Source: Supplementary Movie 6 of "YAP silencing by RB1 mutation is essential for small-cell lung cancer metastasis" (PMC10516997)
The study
The authors use human small-cell lung cancer lines, which grow in suspension and have little YAP, a transcription co-activator. They put YAP back with a doxycycline-inducible construct and compare cell shape, actin and migration with control cells.

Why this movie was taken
Movies 5 and 6 are a pair of H209 cells, control (5) and YAP re-expressing (6), squeezed under a PDMS layer held up by beads or pillars of about 3 µm. This one is most likely the YAP re-expressing cell. Green is Lifeact-TagGFP, which labels F-actin, over a grey transmitted-light image. Single panel. The printed clock runs from 00;00;00;00 to 00;10;03;02, read as about 10 min. No scale bar is seen in the frames provided.

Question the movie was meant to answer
Where is F-actin in a confined cell, how does it change over time, and does the cell change shape or move?

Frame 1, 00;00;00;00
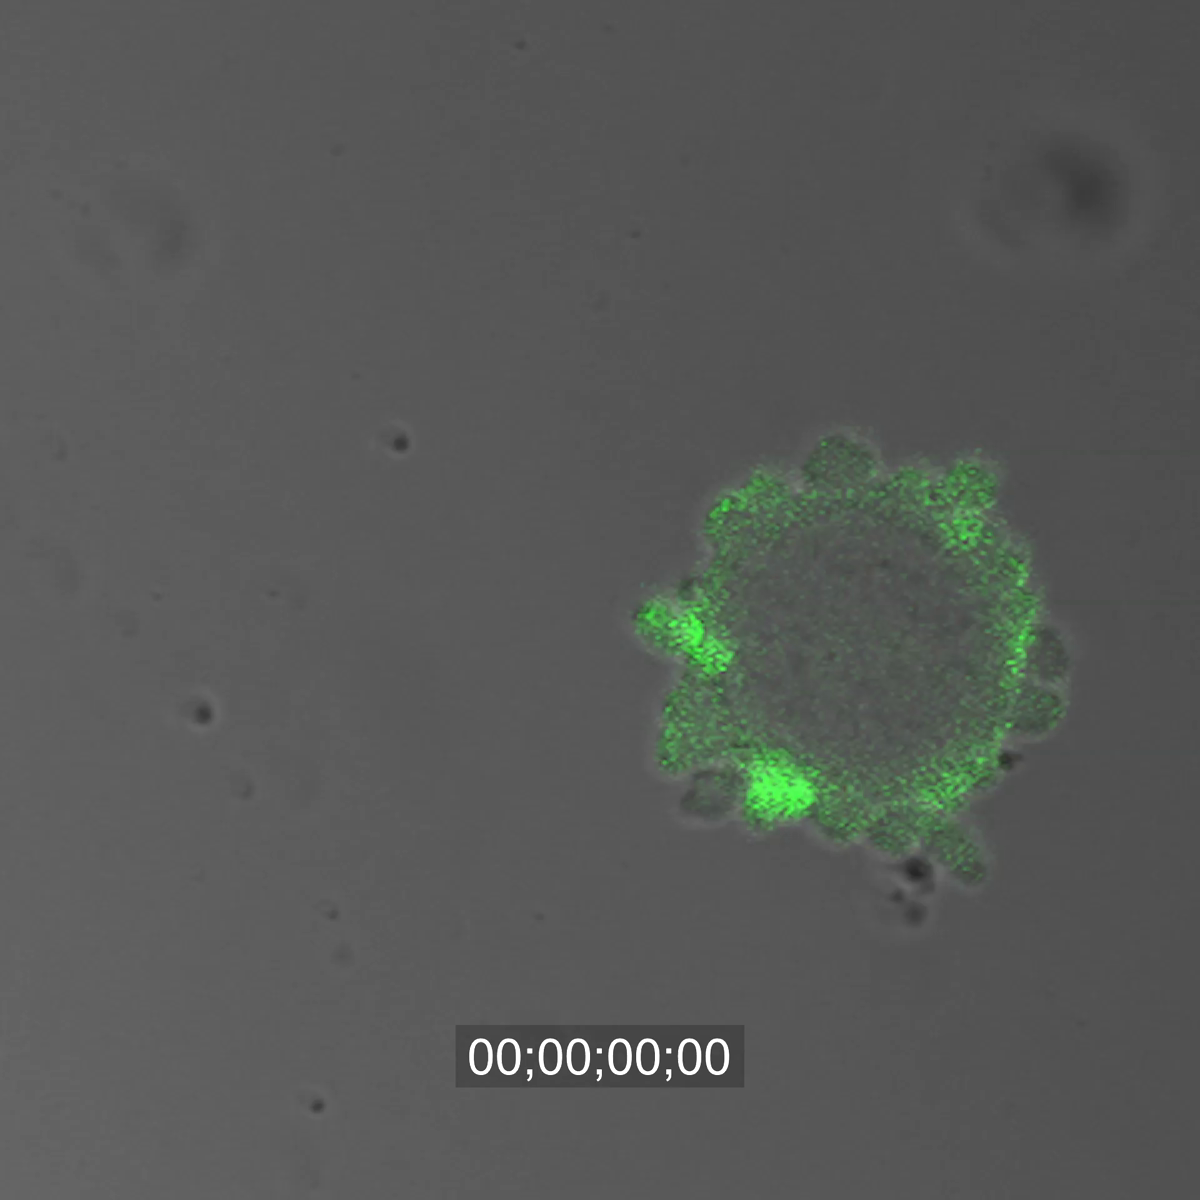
A small-cell lung cancer cell, probably H209 with YAP restored, is flattened under a PDMS roof about 3 µm high, and it is already blebbing around its whole edge. Beneath the membrane of such a cell lies a thin cortex of F-actin, which myosin II keeps under tension. In other confined cells, squeezing raises cortical contractility, and the membrane tears from the cortex or the cortex ruptures, so cytoplasm pushes out a bleb. Actin then reassembles under the bleb membrane and myosin can pull it back. If one side dominates, blebs or cortical flow can drive migration with little adhesion.

Lifeact marks F-actin in a peripheral band around a large, actin-poor centre, probably the flattened nucleus, which fills most of this cell. Several rounded blebs carry little Lifeact and sit outside a brighter cortex, as expected of recently expanded blebs, while others are filled with signal and may be rebuilding their actin. F-actin is densest in one compact patch at the rim and along a nearby finger-like protrusion that reaches back to the cell body; these could be contracting blebs or the start of a polarised side. One frame cannot separate growth from retraction, so the movie tests whether these sites turn over, persist, or move the cell.

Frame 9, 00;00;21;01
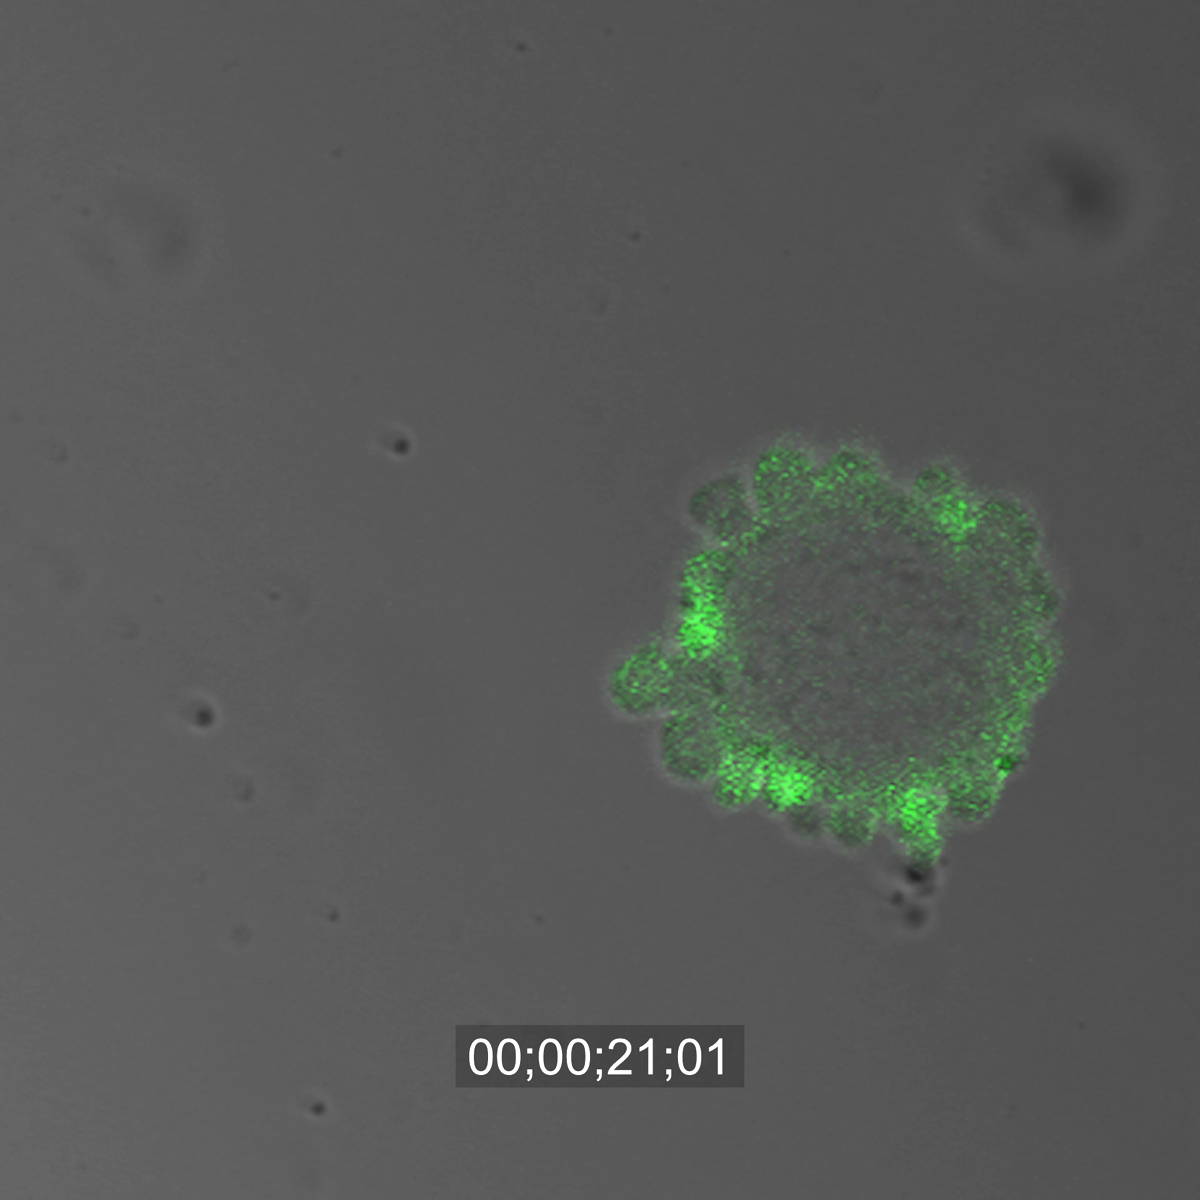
The cell is cycling its blebs: each swells with little F-actin, rebuilds a cortex within about 10 s, then is drawn in. At the top, the Lifeact-poor bleb fills with signal while a new dim bleb opens beside it; that one fills too, and another appears further along. The actin-rich finger collapses into a compact patch at the cell edge, which supports the contracting-bleb reading over a polarised side, and a dim bleb bursts out next to it before gaining Lifeact. A second protrusion brightens as it shortens. Myosin II pulling on the new cortex probably drives these retractions, though myosin is not labelled.

New blebs often open beside refilling ones, in the same rotational sense. Pressure may be escaping through neighbouring weak cortex, but the cell image renews only about every 10 s, so this link is tentative. The original dense rim patch persists but shrinks. The cell body stays put: blebbing all around the edge gives no net direction.

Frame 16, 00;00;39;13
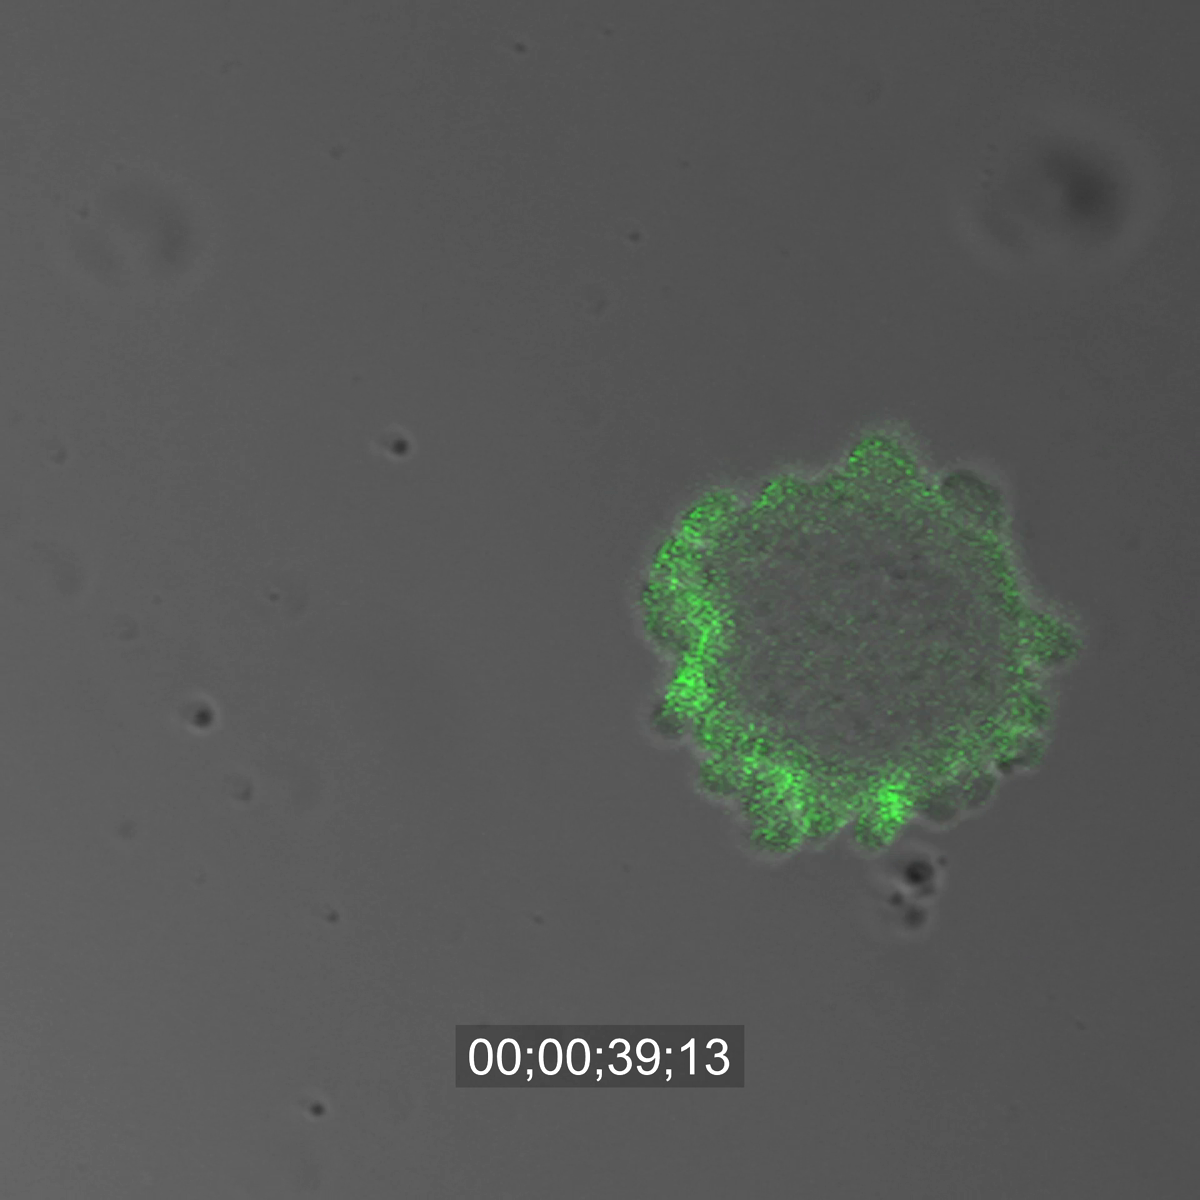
The cell keeps turning over its blebs, and a bleb now shows its old cortex left behind: along the lower right flank, a thin line of F-actin lies inside a Lifeact-poor bulge, so the membrane there has probably peeled off the cortex rather than the whole cortex bending outward. The large bleb on the left side shortens and condenses into a dense F-actin patch, and a dim bleb opens beside it. Higher on that side, dim blebs fill with actin and merge into a broad lobe, while a bright band persists beneath it, probably older cortex not yet dismantled.

The upper right patch disperses within about 10 s, and a dim bleb later opens near its site, suggesting that contracted cortex can weaken and bleb again. New blebs step around the left edge in the earlier rotational sense, but the lower right edge does not follow it, so a cell-wide rotation looks unlikely. F-actin stays richer on the left and bottom, yet the cell body does not travel.

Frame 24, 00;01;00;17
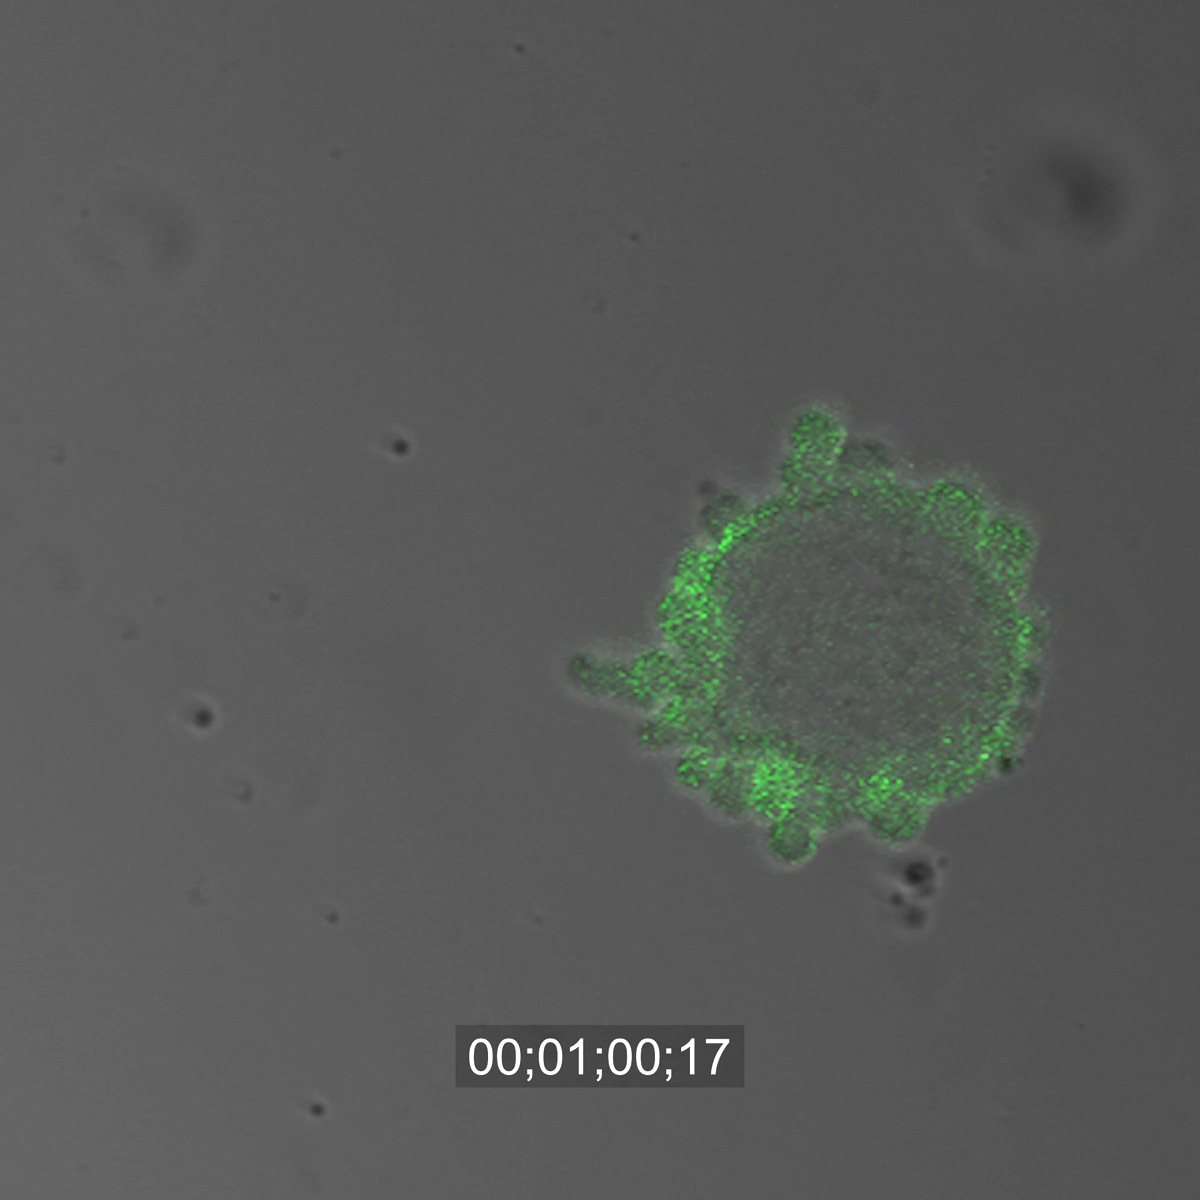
The cell builds two longer protrusions by blebbing. On the left flank, a Lifeact-poor tube bursts out where the dense F-actin patch and small dim bleb were. Ten seconds later its base is rich in F-actin, while its tip is still filling. The base probably regains cortex first, or a second bleb grew from the first; the 10 s image renewal cannot separate these. The dense patch disperses meanwhile, again linking contracted cortex to a new bleb.

At the top, a dim bleb lengthens into an actin-filled finger as the neighbouring filled bleb shrinks and a dim one replaces it. Dim blebs now flank this finger on both sides, so the earlier rotational order does not hold; local weak spots explain it better. At the upper left, a bright F-actin line under a dim bleb again fits membrane detachment. Blebs along the lower right have mostly retracted, leaving a smoother, thin cortex. The cell body still does not travel.

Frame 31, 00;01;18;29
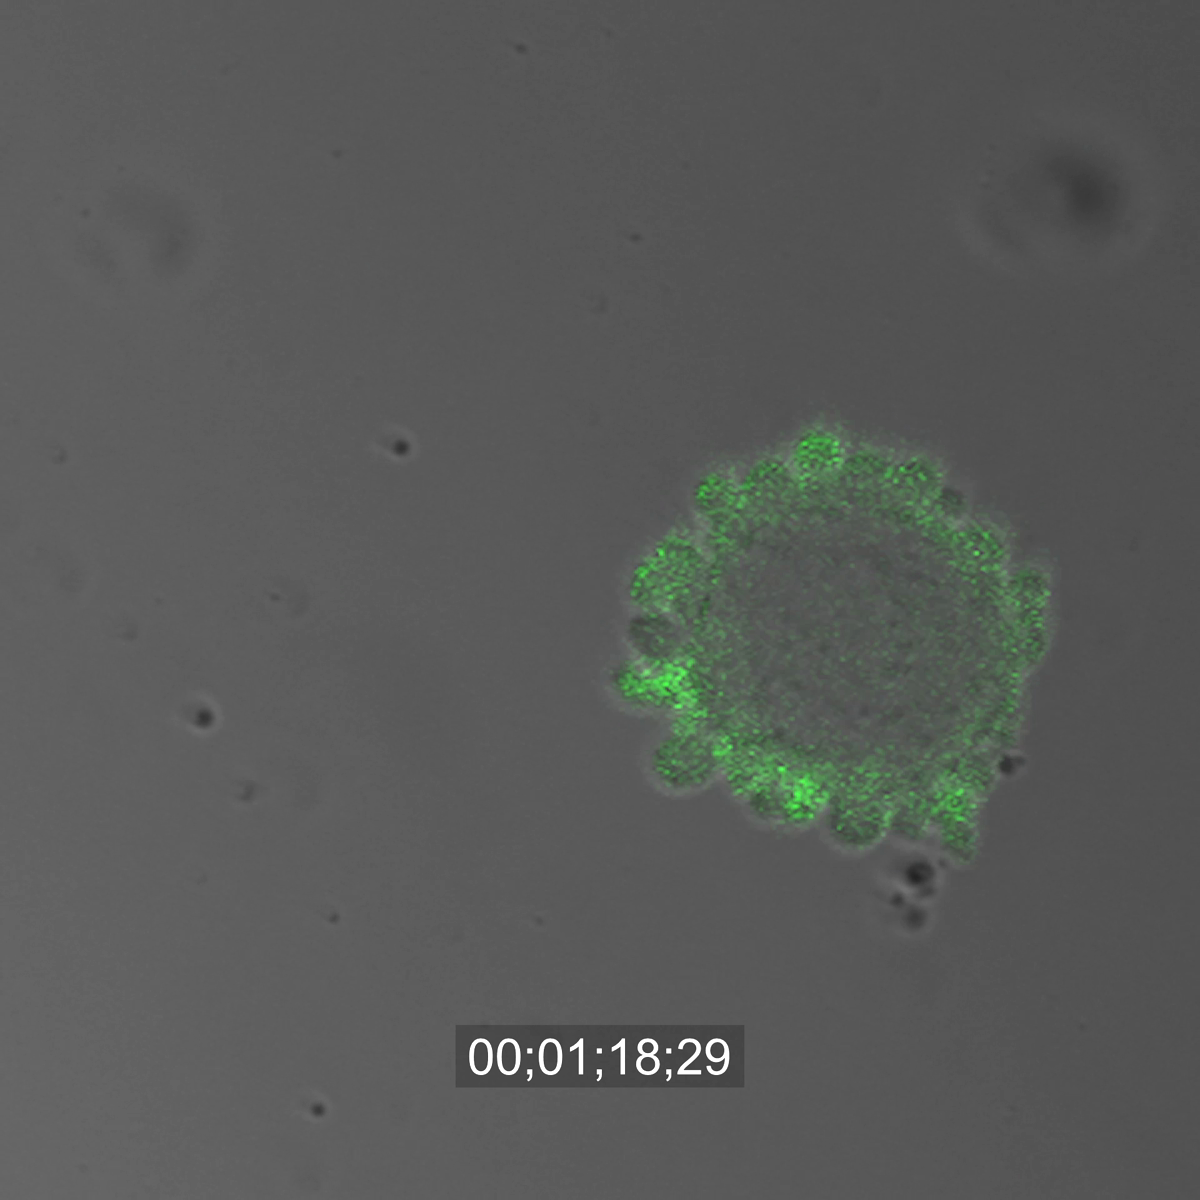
The cell now pulls back both long protrusions, which were short-lived blebs rather than the start of a leading edge. On the left flank, the tube's tip gains F-actin and a dense knot appears near its base; in the next renewed image, the whole tube is shorter and brighter. This fits a rebuilt cortex contracting, probably through myosin II. The top finger also shortens into a compact, F-actin-rich knob.

At the upper left, the bright F-actin line beneath the dim bleb is gone within about 10 s while the blebs outside it gain signal. Old cortex is probably being dismantled as new cortex forms at the membrane. The broad left lobe sinks in too, and a Lifeact-poor bleb opens there, beside the contracting tube.

The smooth lower right was only a pause: a dim-tipped protrusion emerges at its lower end and then fills with F-actin. Activity stays spread around the edge, and the cell body does not travel.

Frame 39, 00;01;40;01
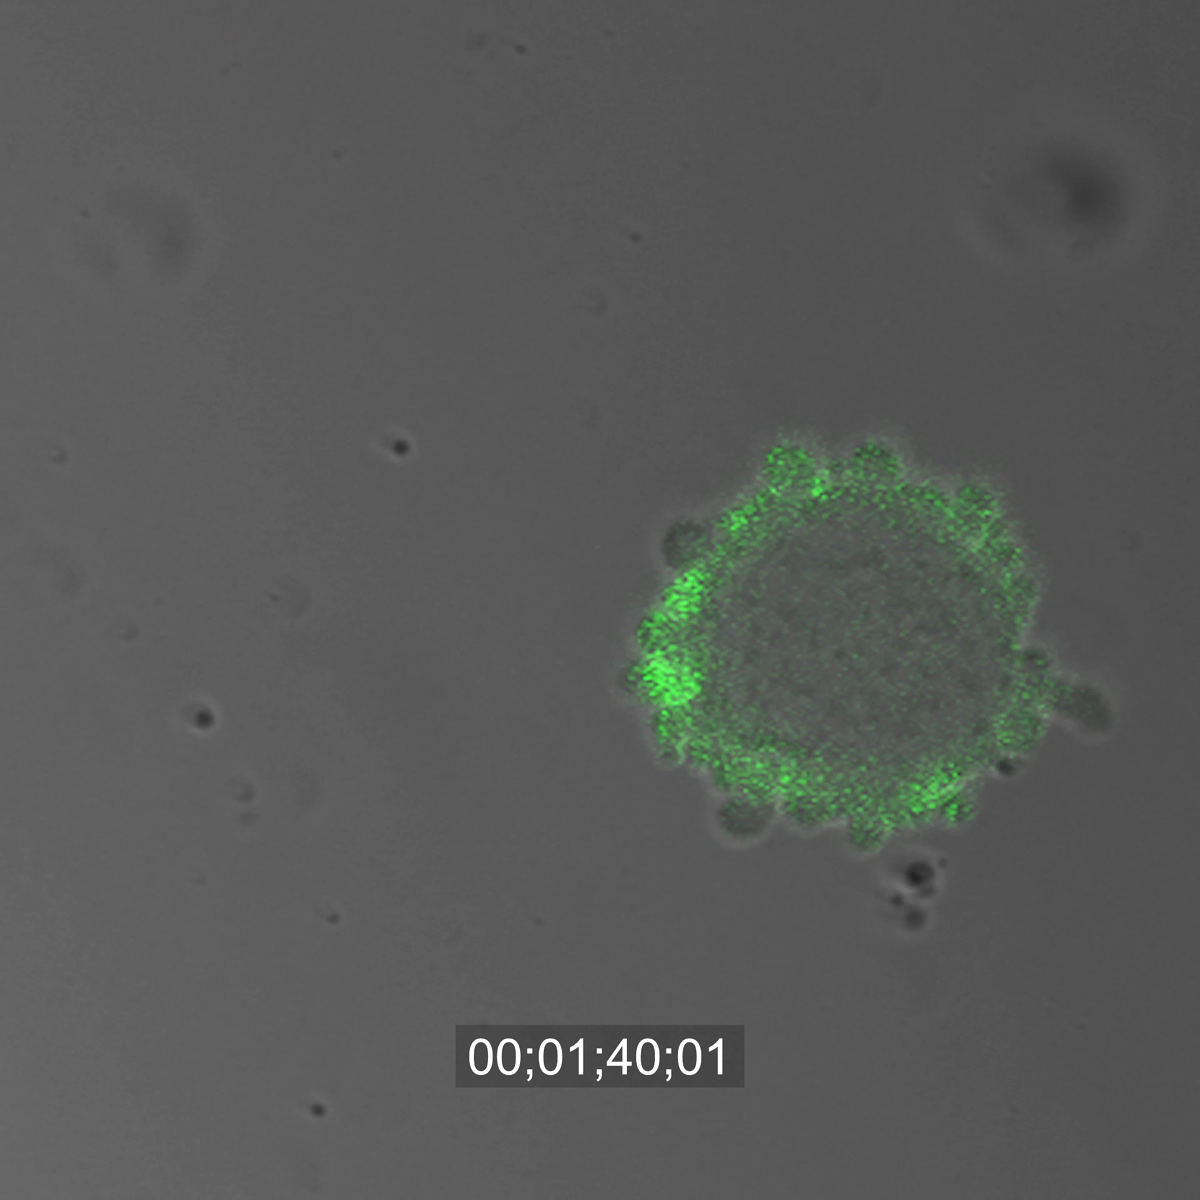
The cell draws in most of its blebs at about the same time, then opens a new set. By 1:29 the left tube has collapsed into a dense F-actin patch at the rim, the dim bleb beside it has filled, and the top knob and the protrusion at the lower right have shortened. This again fits contraction of rebuilt cortex.

At the next image renewal, Lifeact-poor blebs bulge from the upper left and lower left, flanking the dense patch. The largest new protrusion appears on the opposite side: a dim bleb on the lower right flank has gained F-actin, and a Lifeact-poor tube now extends beyond it through a narrow neck. Cytoplasm probably burst through a small gap in the bleb's young cortex, which supports the earlier idea that one bleb can grow from another. Contraction on the left may have raised the pressure, with the thinner right cortex giving way, but this is a guess. The actin-rich left side persists, yet the cell body still does not travel.

